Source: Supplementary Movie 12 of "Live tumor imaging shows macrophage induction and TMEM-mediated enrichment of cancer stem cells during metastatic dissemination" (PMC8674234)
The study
The authors use a fluorescent reporter of the cancer stem cell state to follow breast cancer cells in living mouse tumours and in culture, and ask how the cells around them, including macrophages, relate to that state.

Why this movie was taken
It is a culture counterpart to the imaging in live tumours. Human MDA-MB-231 breast cancer cells are grown with BAC1.2F5 macrophages. All tumour cells carry tdTomato (red, a volume marker) and SORE6>GFP, a destabilised GFP driven by Sox2/Oct4 (or paralog) activity; GFP above the level of a minCMV>GFP control counts as stem-like. Macrophages are unlabelled and visible only in phase contrast (gray). Panels, left to right: red; GFP; the same GFP in the Fire colour table (intensity); merge of red, green and phase, where red plus green looks orange to yellow. The white dashed line outlines one tumour cell. The clock runs 00:00 to 08:50, read as h:min, about 10 min per frame. No scale bar is visible.

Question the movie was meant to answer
Does the reporter signal in the outlined tumour cell change over time, and how does this relate to its encounters with other cells?

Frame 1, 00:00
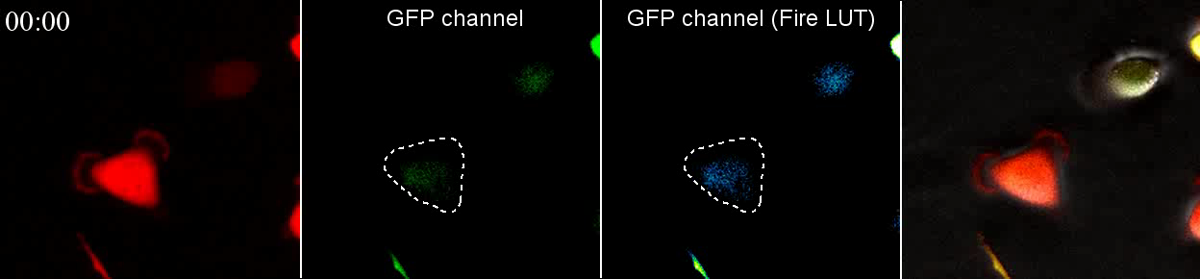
The system is a two-cell community: motile MDA-MB-231 breast cancer cells sharing a dish with BAC1.2F5 macrophages. Each tumour cell makes tdTomato regardless of its state, but makes destabilised GFP only as far as Sox2/Oct4-type factors drive the SORE6 element. Because that GFP is degraded quickly, its level follows recent promoter activity, with a lag of hours for transcription, translation and fluorophore maturation. The test is whether one cell's stem-like programme shifts, and whether any shift follows contact with a neighbour.

The outlined cell starts with little reporter activity: its tdTomato is strong, yet its GFP is sparse and sits at the low end of the Fire scale, so it is probably non-stem-like, though the minCMV threshold is not shown. It is spread and polarised, with thin curved lamellipodia at two corners that suggest it is probing in two directions, and it touches no visible cell. The population is already mixed, since a thin elongated tumour cell below and another at the field's edge have much stronger GFP. The rounded, phase-bright cell nearby is ambiguous. Its faint signal in both channels could mean a macrophage with autofluorescence or ingested tumour material, or a dim, loosely attached tumour cell.

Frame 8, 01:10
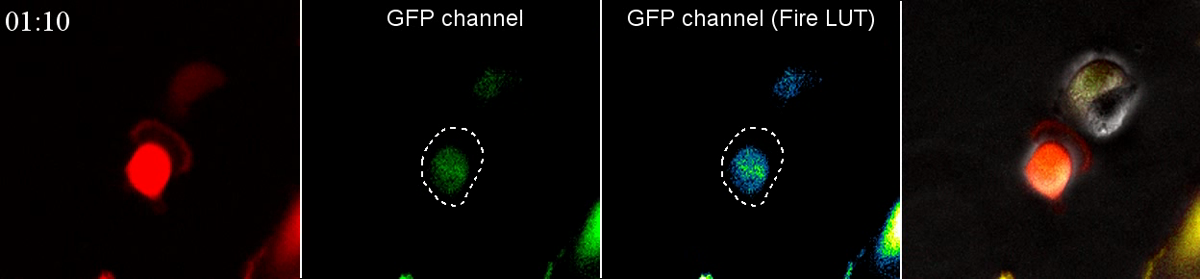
The outlined tumour cell switches from two-way probing to a single front just as an unlabelled cell, very likely a macrophage, arrives. That cell appears beside the dim neighbour at 00:20 and by 00:40 lies at or almost against the tumour cell's leading lamellipodium. The tumour cell then withdraws its opposite corner, and between 00:40 and 00:50 its body contracts from a triangle to a compact oval, keeping a broad lamellipodium toward the pair. Fast retraction like this probably reflects actomyosin contraction, and the orientation could be chemotactic or chance.

Its GFP stays sparse until 00:40, triples within 10 minutes and is about fivefold higher on the display by 01:10, though still in the lower half of the Fire scale. Over the same time the projected body shrinks by nearly a third and tdTomato brightens too, so a thicker cell body probably explains much of the rise. The fold is inflated, because half the spread cell's pixels lay at the display's black level. Minutes after the encounter is also too soon for new transcription to show.

The newcomer's lack of fluorescence weakens the autofluorescence reading of the dim cell, which now presses against it; a weakly labelled tumour cell or a macrophage carrying tumour material remains possible.

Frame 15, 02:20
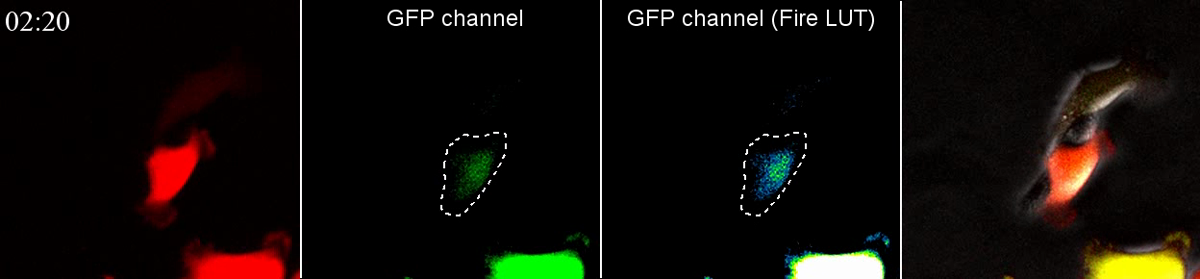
The tumour cell and the macrophage move from near contact to a sustained, body-to-body contact, and the tumour cell's protrusions rearrange around it. By 01:30 the macrophage meets the tumour cell's front lamellipodium. By 01:40 the broad sheet facing it is largely lost, leaving small ruffles at a free corner and at the opposite pole. This resembles contact inhibition of locomotion, in which touch locally suppresses Rac-driven actin assembly, but the tumour cell does not flee: its flattened side stays against the macrophage through 02:20.

The dim neighbour spreads from rounded to long and thin beside them. From about 01:50 unlabelled granular material also lies along the tumour cell's far flank, and by 02:10 it reaches outward beyond the cell; it is either a second macrophage or a thin process.

Reporter output has not risen overall. GFP falls and turns patchy as the cell spreads, then partly recovers as it compacts at 02:20, which supports cell thickness as the explanation for the earlier rise. Nearly an hour of contact is probably still too short to judge a promoter response.

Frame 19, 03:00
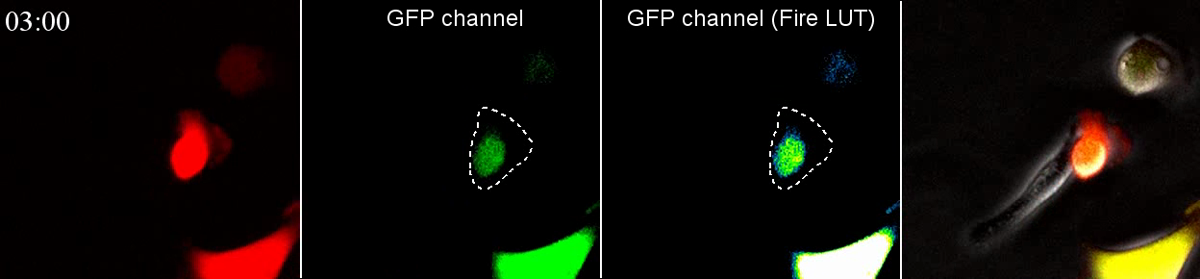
The three-cell cluster breaks down to a pair: the dim neighbour lets go, while the macrophage stays joined to the tumour cell and stretches. The macrophage slides along the tumour cell's flank and by 03:00 is a long, thin shape pointing away, one end still against the tumour cell. This suggests that the unlabelled material on that flank was this macrophage's own process, not a second cell. The dim neighbour is free by 02:40 and rounds up, ending its part in the contact.

The tumour cell narrows into a spindle and loses its ruffle at the far pole, while its lamellipodium persists on the side away from the macrophage. Between 02:50 and 03:00 its tail snaps in, leaving a compact oval. This fits repolarisation away from the contact, probably by local Rac suppression and rear actomyosin contraction.

GFP stays low in the spindle, then doubles with that retraction as the projected body shrinks by about a fifth. A rise within 10 minutes is mostly thickening. It exceeds the 02:20 level, so a small real increase remains possible, but saturated tdTomato cannot correct for thickness.

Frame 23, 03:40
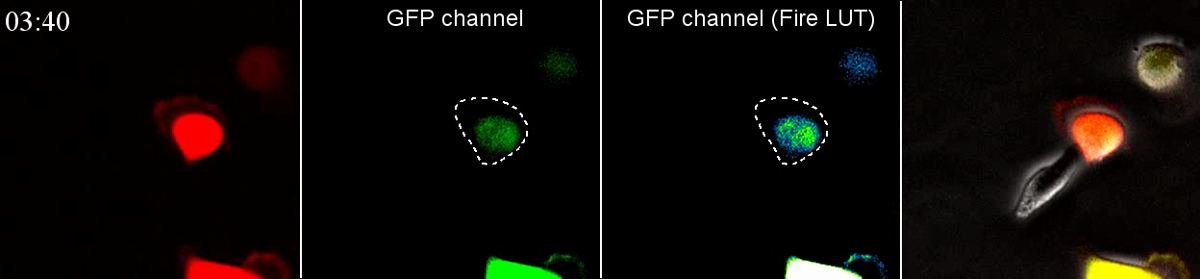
The tumour cell migrates away from the macrophage, but the macrophage keeps hold and follows. Between 03:00 and 03:20 the tumour cell merges its two lamellipodial lobes into one crescent on the side away from the contact, and its body advances behind it. This fits a single Rac-driven front with contractility at the rear. The macrophage stays joined by a thin process, stretched until about 03:20. Its far end then retracts, and by 03:40 it is much shorter and nearer the tumour cell, whose rear is drawn to a point where they meet. That point suggests adhesion under tension, though an ordinary retracting tail would look similar.

The tumour cell's GFP climbs further to 03:10, when the body is smallest, then fluctuates and is back near its 03:00 level by 03:40 as the body broadens. These swings follow thickness. Yet at 03:40, with the same projected area as at 01:30, the cell is about a quarter brighter, and clearly brighter than at 01:10. About two hours after firm contact, a small promoter increase is therefore possible, though two shapes of equal area need not be equally thick.

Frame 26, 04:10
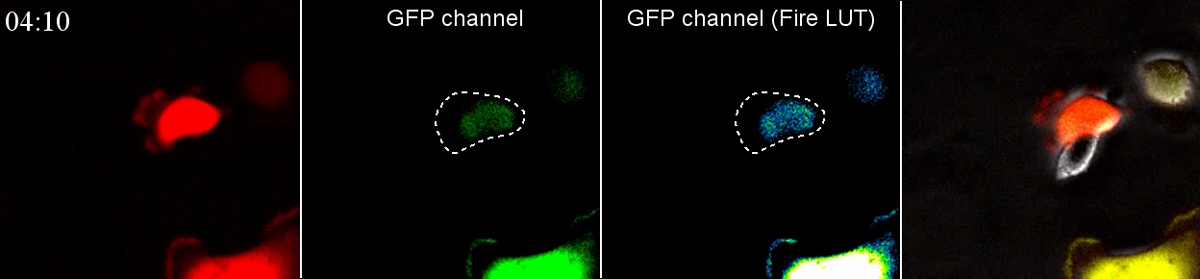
The macrophage closes the gap and turns a thin tether into a broad contact. Its far end retracts steadily toward the tumour cell while its front stays anchored, so by 04:10 it is short and compact. This looks like rear contraction hauling the body toward a firm adhesion, and any chemoattractant drawing it in is a guess.

The tumour cell loses its pointed rear by 03:50, then flattens and becomes concave where the macrophage presses, bending into a crescent over it by 04:00. Its body hardly advances after 03:50, and its single front breaks up into ruffles on the side away from the macrophage and beside the contact, with a small protrusion at the opposite tip. Protrusion continues without productive migration, perhaps because the macrophage holds it.

SORE6>GFP recovers briefly in the compact oval at 03:50, then drops toward the low end of the Fire scale by 04:10 as the cell spreads. The drop does not show falling promoter activity: at 04:10 the signal is slightly above what it was at 02:20–02:50, when the body covered nearly the same area. About 2.5 hours after firm contact, shape explains the short-term fall, and a small underlying gain is possible but within the uncertainty of the shape match.

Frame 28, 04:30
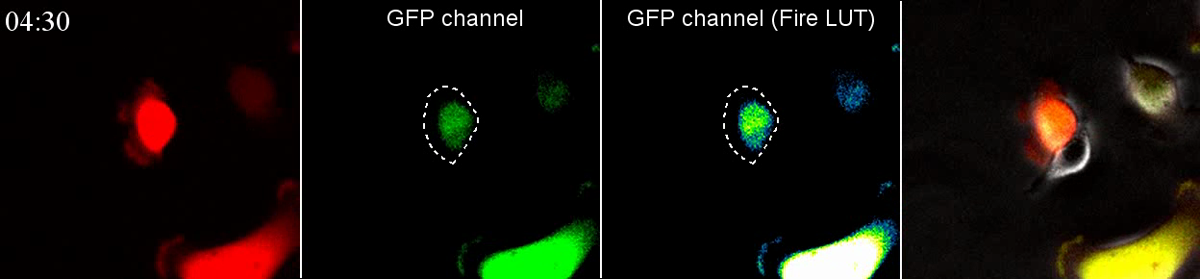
The tumour cell rounds up against the macrophage instead of breaking free. It first pulls in the tip pointing toward the dim neighbour, turning from a crescent into a slanted oval by 04:20, then shortens into a compact teardrop by 04:30. Cortical actomyosin contraction probably drives this, while ruffles persist on the side away from the macrophage. The body's shift that way comes largely from tip withdrawal, so it is weak evidence for renewed migration.

The macrophage slides along the tumour cell's flank, lying broadside at 04:20. By 04:30 it curls against the tapered end and flank, with a thin process extending outward, so contact is being remodelled rather than lost.

SORE6>GFP rises at both steps, reaching mid-scale in the body's centre. The dim neighbour stays low, which argues against brighter illumination. Three hours after firm contact, promoter induction is plausible, but the rise again tracks compaction; only signal that persists when the cell respreads would separate the two.

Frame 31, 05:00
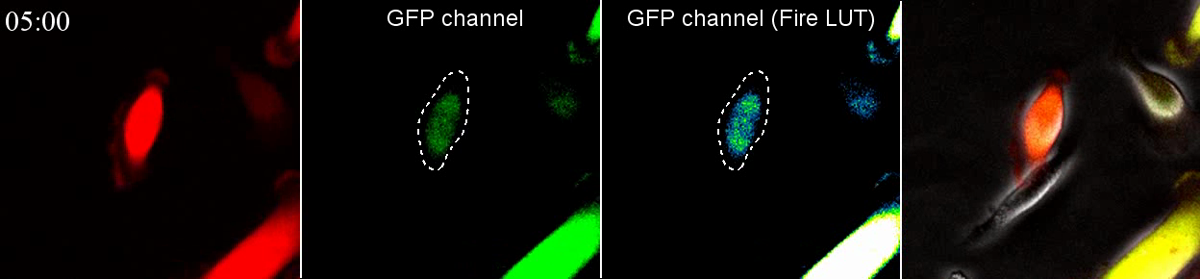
The macrophage lets its broad hold loosen and repolarises outward, while the tumour cell elongates without separating from it. At 04:40 the macrophage is still curled against the tumour cell, but its outer process has lengthened. By 04:50 the whole cell has straightened into a thin spindle, its flank crossing the tumour cell's tapered end, and it barely advances by 05:00. Such fast extension probably combines actin-driven protrusion with release of part of the adhesion.

The tumour cell stretches from a teardrop into a spindle. Its side ruffles narrow, and its lamella concentrates at the end touching the macrophage, with a small ruffle at the opposite pole. So contact is not simply suppressing protrusion here, contrary to a strict contact-inhibition reading.

SORE6>GFP peaks at 04:40 while the cell is compact, then falls by more than a third by 05:00 as it elongates, so shape again sets much of the brightness. But the rise partly survives: at 05:00 the cell is about a third brighter than at 04:10 and some 70% brighter than the 02:40–02:50 spindle, although its body covers nearly the same area. About 3.5 hours after firm contact, thickness alone no longer explains the signal easily, and a gradual gain in promoter output is plausible.

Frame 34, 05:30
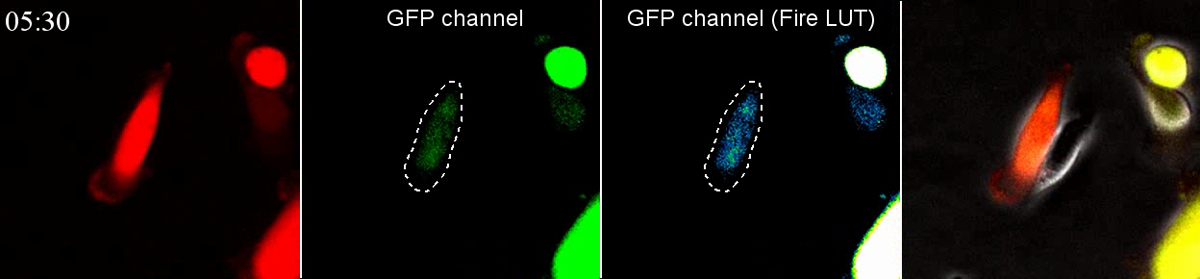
The tumour cell and macrophage now polarise in opposite directions but stay in contact. The macrophage abandons its outward extension: by 05:10 its outer process has retracted, and by 05:20 it has slid along the tumour cell's flank, with a new process pointing the other way. It remains alongside at 05:30, so the earlier outward turn was not a departure. The tumour cell elongates further and commits to one front, the end the macrophage has vacated. Its lamella spreads into a fan there while the opposite end thins into a tail, consistent with relieved local inhibition or simply persistent Rac-driven protrusion.

SORE6>GFP declines toward the low end of the Fire scale as the cell stretches to its greatest length so far, while the dim neighbour stays steady. The decline tracks spreading and is not a return to the start: the cell is nearly twice as bright as at 01:50 and almost three times as bright as at 00:00, when its body covered about the same area, though black-level clipping exaggerates such ratios. Four hours after firm contact, a modest sustained gain is likely beneath the shape effect.

A strongly reporter-positive tumour cell comes in from the field's edge as a smooth sphere by 05:10, then reaches the dim neighbour. Mitotic entry or contractile detachment could cause this rounding.

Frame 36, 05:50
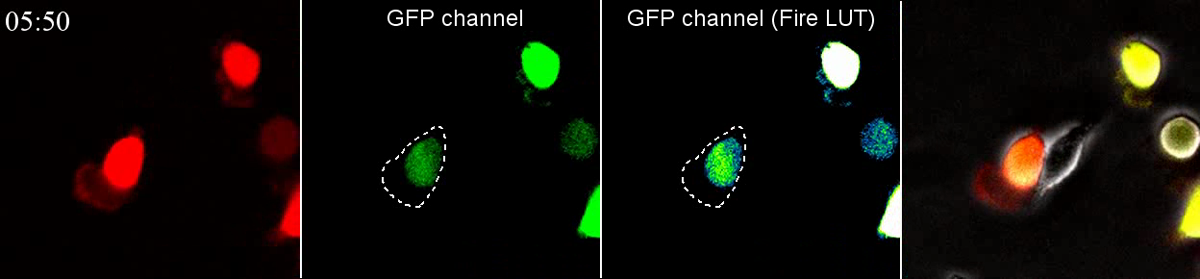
The tumour cell completes a front-led step: with its fan-shaped lamella already in place, it lets go of its tail and draws its body in behind. The long tail is largely gone by 05:40, and by 05:50 the spindle is a compact oval with only a short stub, while the lamella broadens on the side away from the macrophage. Rear actomyosin contraction and adhesion release would explain this. The macrophage stays against its flank, extending a thin process outward toward the strongly reporter-positive cell by 05:50.

SORE6>GFP rises at both steps, to mid-scale across much of the body, slightly above 04:30 at the same projected area. The jump accompanies compaction, but the level it returns to supports a slow gain more than four hours after firm contact. The dim neighbour gives a second example of the shape effect: it detaches, rounds into a smooth phase-bright sphere, and its GFP roughly doubles within 20 minutes. Such rounding could be mitotic entry or loss of adhesion.

The strongly positive cell loses its spherical shape and extends small lamellae without dividing, making mitotic entry less likely for it than transient contractile rounding.

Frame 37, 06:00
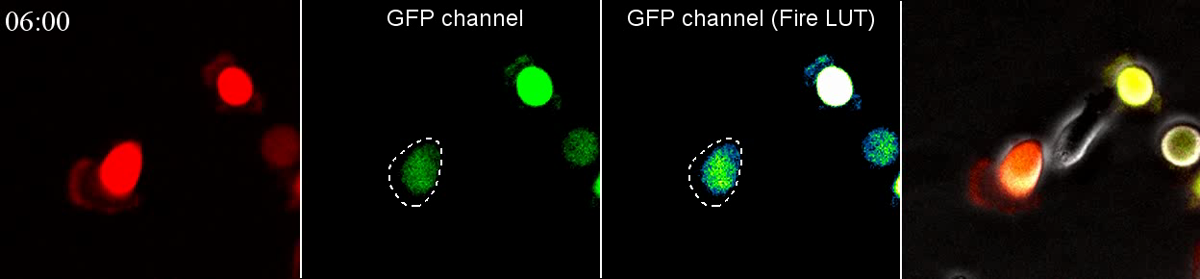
The macrophage begins to trade one tumour-cell partner for another, turning last frame's thin process into a broad front. Its body stretches into a long spindle whose leading end meets or nearly meets the strongly reporter-positive cell, while its rear peels off the outlined cell's flank, leaving at most an end-on contact. This probably combines actin-driven protrusion with release of rear adhesions; attraction to the positive cell remains a guess. That cell contributes by shifting toward the macrophage and rounding up, and its small lamellae now lie mainly on other sides.

The outlined cell stays a compact oval and keeps its lobed lamellipodium on the side away from the macrophage, so this front does not depend on broad contact.

Its SORE6>GFP stays low to mid-scale, slightly dimmer and patchier, without further rise despite the compact shape. One interval cannot distinguish a plateau from induction. The dim neighbour brightens slightly again, so small changes deserve caution.

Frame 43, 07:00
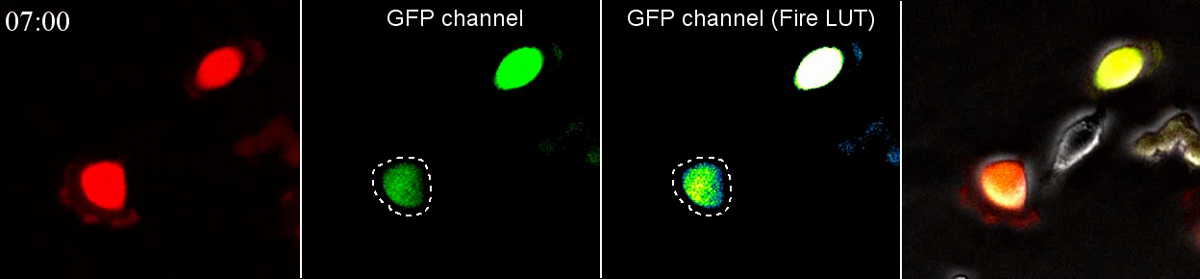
The macrophage samples the strongly reporter-positive cell, then lets that hold weaken and reaches back for the outlined tumour cell. Its front presses broadly against the positive cell until 06:20 and narrows to a tip that barely reaches it from 06:50. Its rear is clear of the outlined cell at 06:10–06:20, then sends back a process that widens beside that cell at 06:40. This probably reflects weakening front adhesion as protrusion shifts to the other pole. The positive cell spreads, then pulls in its tail and compacts away by 07:00.

The dim neighbour very probably divides. Its sphere lengthens at 06:40, is split by a narrow furrow with blebbing at 06:50, and forms separate lobes that begin to spread by 07:00. Its rounding since 05:40 therefore fits mitosis, and a weakly labelled tumour cell is now its likeliest identity.

The outlined cell stays compact and extends a small point toward the macrophage from about 06:20, which it withdraws by 07:00 as ruffles spread along its sides. Its SORE6>GFP holds through the brief loss of contact and ends brighter, at mid-scale, as the body compacts slightly. At about 06:20 it is twice as bright as it was at similar area at 02:20–02:50, so a promoter increase is now well supported, although rounding still adds to the signal.

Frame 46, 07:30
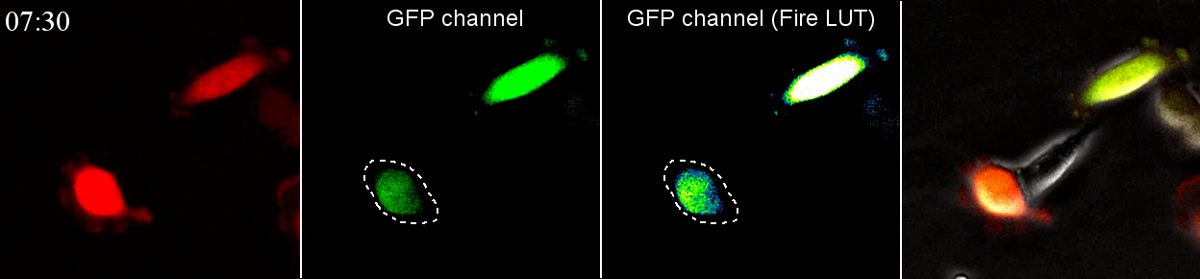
The macrophage re-establishes broad contact with the outlined tumour cell. It advances with its nearer process leading, then by 07:30 spreads that end against the cell's flank while its body narrows into a long tail toward the strongly reporter-positive cell. This fits adhesion and actin-driven spreading at the new front, with the rear yet to detach; what guides it is unknown.

The tumour cell keeps a flattened side toward the approaching macrophage until 07:20, then becomes a slanted oval and pushes out a narrow protrusion right beside the contact, with ruffles at the opposite pole. So touch does not simply suppress protrusion here; whether it sets the new site is a guess.

SORE6>GFP slips slightly from its 07:00 peak and looks patchier on the macrophage-facing side, but the body has spread by about a tenth, which accounts for the loss. At 07:20–07:30 the cell covers about the same area as at 05:00 and is roughly 50% brighter, so the underlying gain continues. The positive cell's tdTomato fades as it elongates, again showing the thickness effect, while its GFP stays saturated in Fire and cannot report modest changes.

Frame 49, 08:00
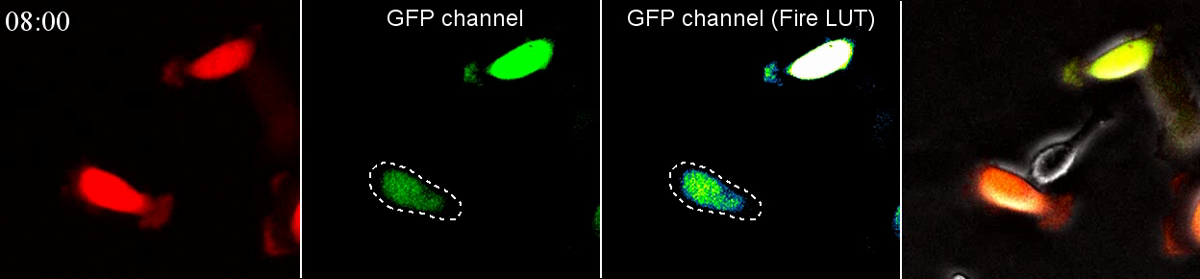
The macrophage peaks in its hold on the outlined tumour cell, then contracts, while the tumour cell commits to the protrusion that began beside the contact. By 07:40 the macrophage's broad base lies along the tumour cell's flank. It then narrows, and by 08:00 its body is a compact, phase-bright oval touching at most a small patch, with a long process still directed toward the strongly positive cell. Actomyosin contraction with partial adhesion release would explain this.

The tumour cell's protrusion widens into a fan-shaped lamella by 07:40. Its body elongates toward it and the opposite ruffles shrink, fitting a single Rac-driven front, with little net migration yet.

SORE6>GFP dips slightly, then recovers as the cell lengthens, extending further into its tapered end. This is the respreading test that earlier shapes lacked. With its body at about the same area as in the 02:20–02:50 contact and no brighter in tdTomato, the cell is more than twice as bright in GFP. Thickness cannot easily explain that, so Sox2/Oct4-type promoter output has probably risen, although saturated tdTomato remains an imperfect check. The positive cell again dims on spreading and brightens on compaction by 08:00, so thickness still matters for short-term swings.

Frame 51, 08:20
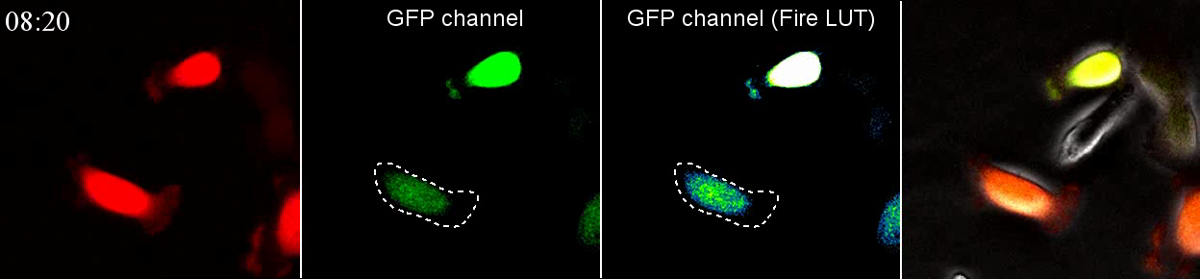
The macrophage releases the outlined tumour cell, ending the contact it had just re-established. A narrow gap opens by 08:10 and widens by 08:20 as the macrophage lengthens toward the dim cells and the strongly reporter-positive cell. Its process thickens and its body follows, fitting actin-driven protrusion at that pole with adhesion release and contraction behind. The dim neighbour has spread flat and now shows two bodies with a waist between them, as expected for daughters that have not fully parted.

Freed from touch, the tumour cell keeps its established front: the fan-shaped lamella persists and broadens slightly, with small ruffles at the opposite pole. Its body barely advances, so separation comes mainly from the macrophage leaving.

SORE6>GFP holds at 08:10, then becomes slightly dimmer and patchier by 08:20, fading from the front taper. The drop is under a tenth and comes as the body spreads slightly, so it neither weakens the case for raised output nor points to an effect of lost contact.

The positive cell stretches, then retracts its tail beside the macrophage's tip, compacting into a teardrop; tdTomato brightens again, as thickness predicts.

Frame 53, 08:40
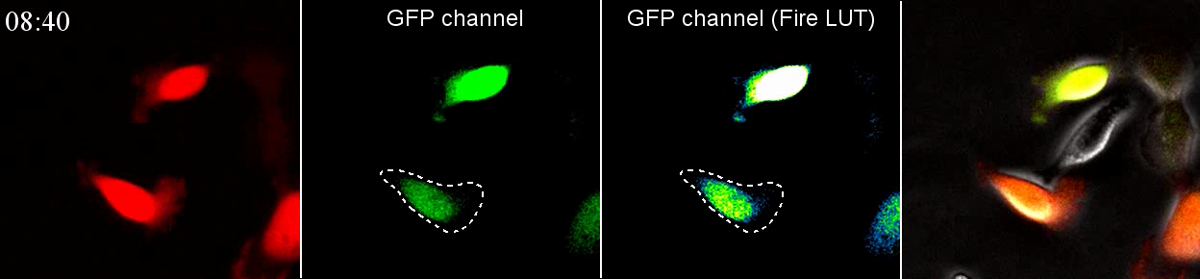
The macrophage reverses its release and reaches back for the outlined tumour cell, so the lost contact at 08:20 was only a pause. Its nearer end tapers toward the tumour cell by 08:30, and by 08:40 a thin dark process meets, or nearly meets, the flank at the notch between body and lamella. The macrophage's body hardly moves, so this is probably local actin-driven protrusion, with its other end still held near the dim cells.

The tumour cell shifts its body toward its front as its rear narrows, then spreads a broader lamella while the rear draws out to a point. That fits front-led migration with the tail still adherent.

SORE6>GFP rises by about a fifth by 08:30 as the body narrows, and the gain remains at 08:40 despite wider protrusions. The 10-minute jump is mostly thickening, because the fluorescent body itself is compact. The level is not: at 08:40 the cell is about 60% brighter than at 05:00, when its projected area and elongation were nearly the same. Raised promoter output is the better explanation for that difference.

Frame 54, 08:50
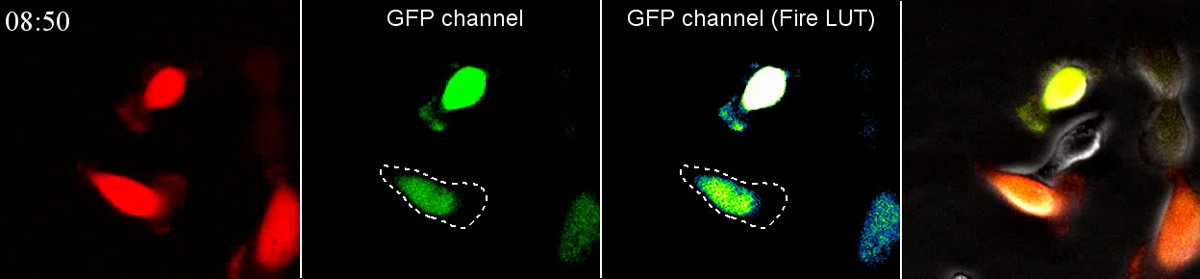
The macrophage turns its renewed reach into firmer contact with the outlined tumour cell. Its far end pulls back from beside the dim cells, its body shortens toward the tumour cell, and the thin process thickens into a short neck against the flank at the lamella's base. As at 04:10, this fits rear contraction hauling the body toward a front adhesion.

The tumour cell keeps its pointed rear and its lamella, where tdTomato fades, suggesting thinning; its body barely advances. The strongly reporter-positive cell rounds its body while extending a lamella on the side away from the dim cells.

SORE6>GFP reaches the highest level of the movie, at or just above mid-scale, in an elongated body rather than a rounded one. Compared at equal projected area, the signal has climbed gradually since about 03:00, by at least twofold over the 02:20–02:50 level, without a matching rise in tdTomato. Over repeated macrophage contact this supports a real gain in Sox2/Oct4-type activity. The tdTomato is partly saturated, crossing of the minCMV threshold is not shown, and one cell without a contact-free control cannot establish that the macrophage caused it.

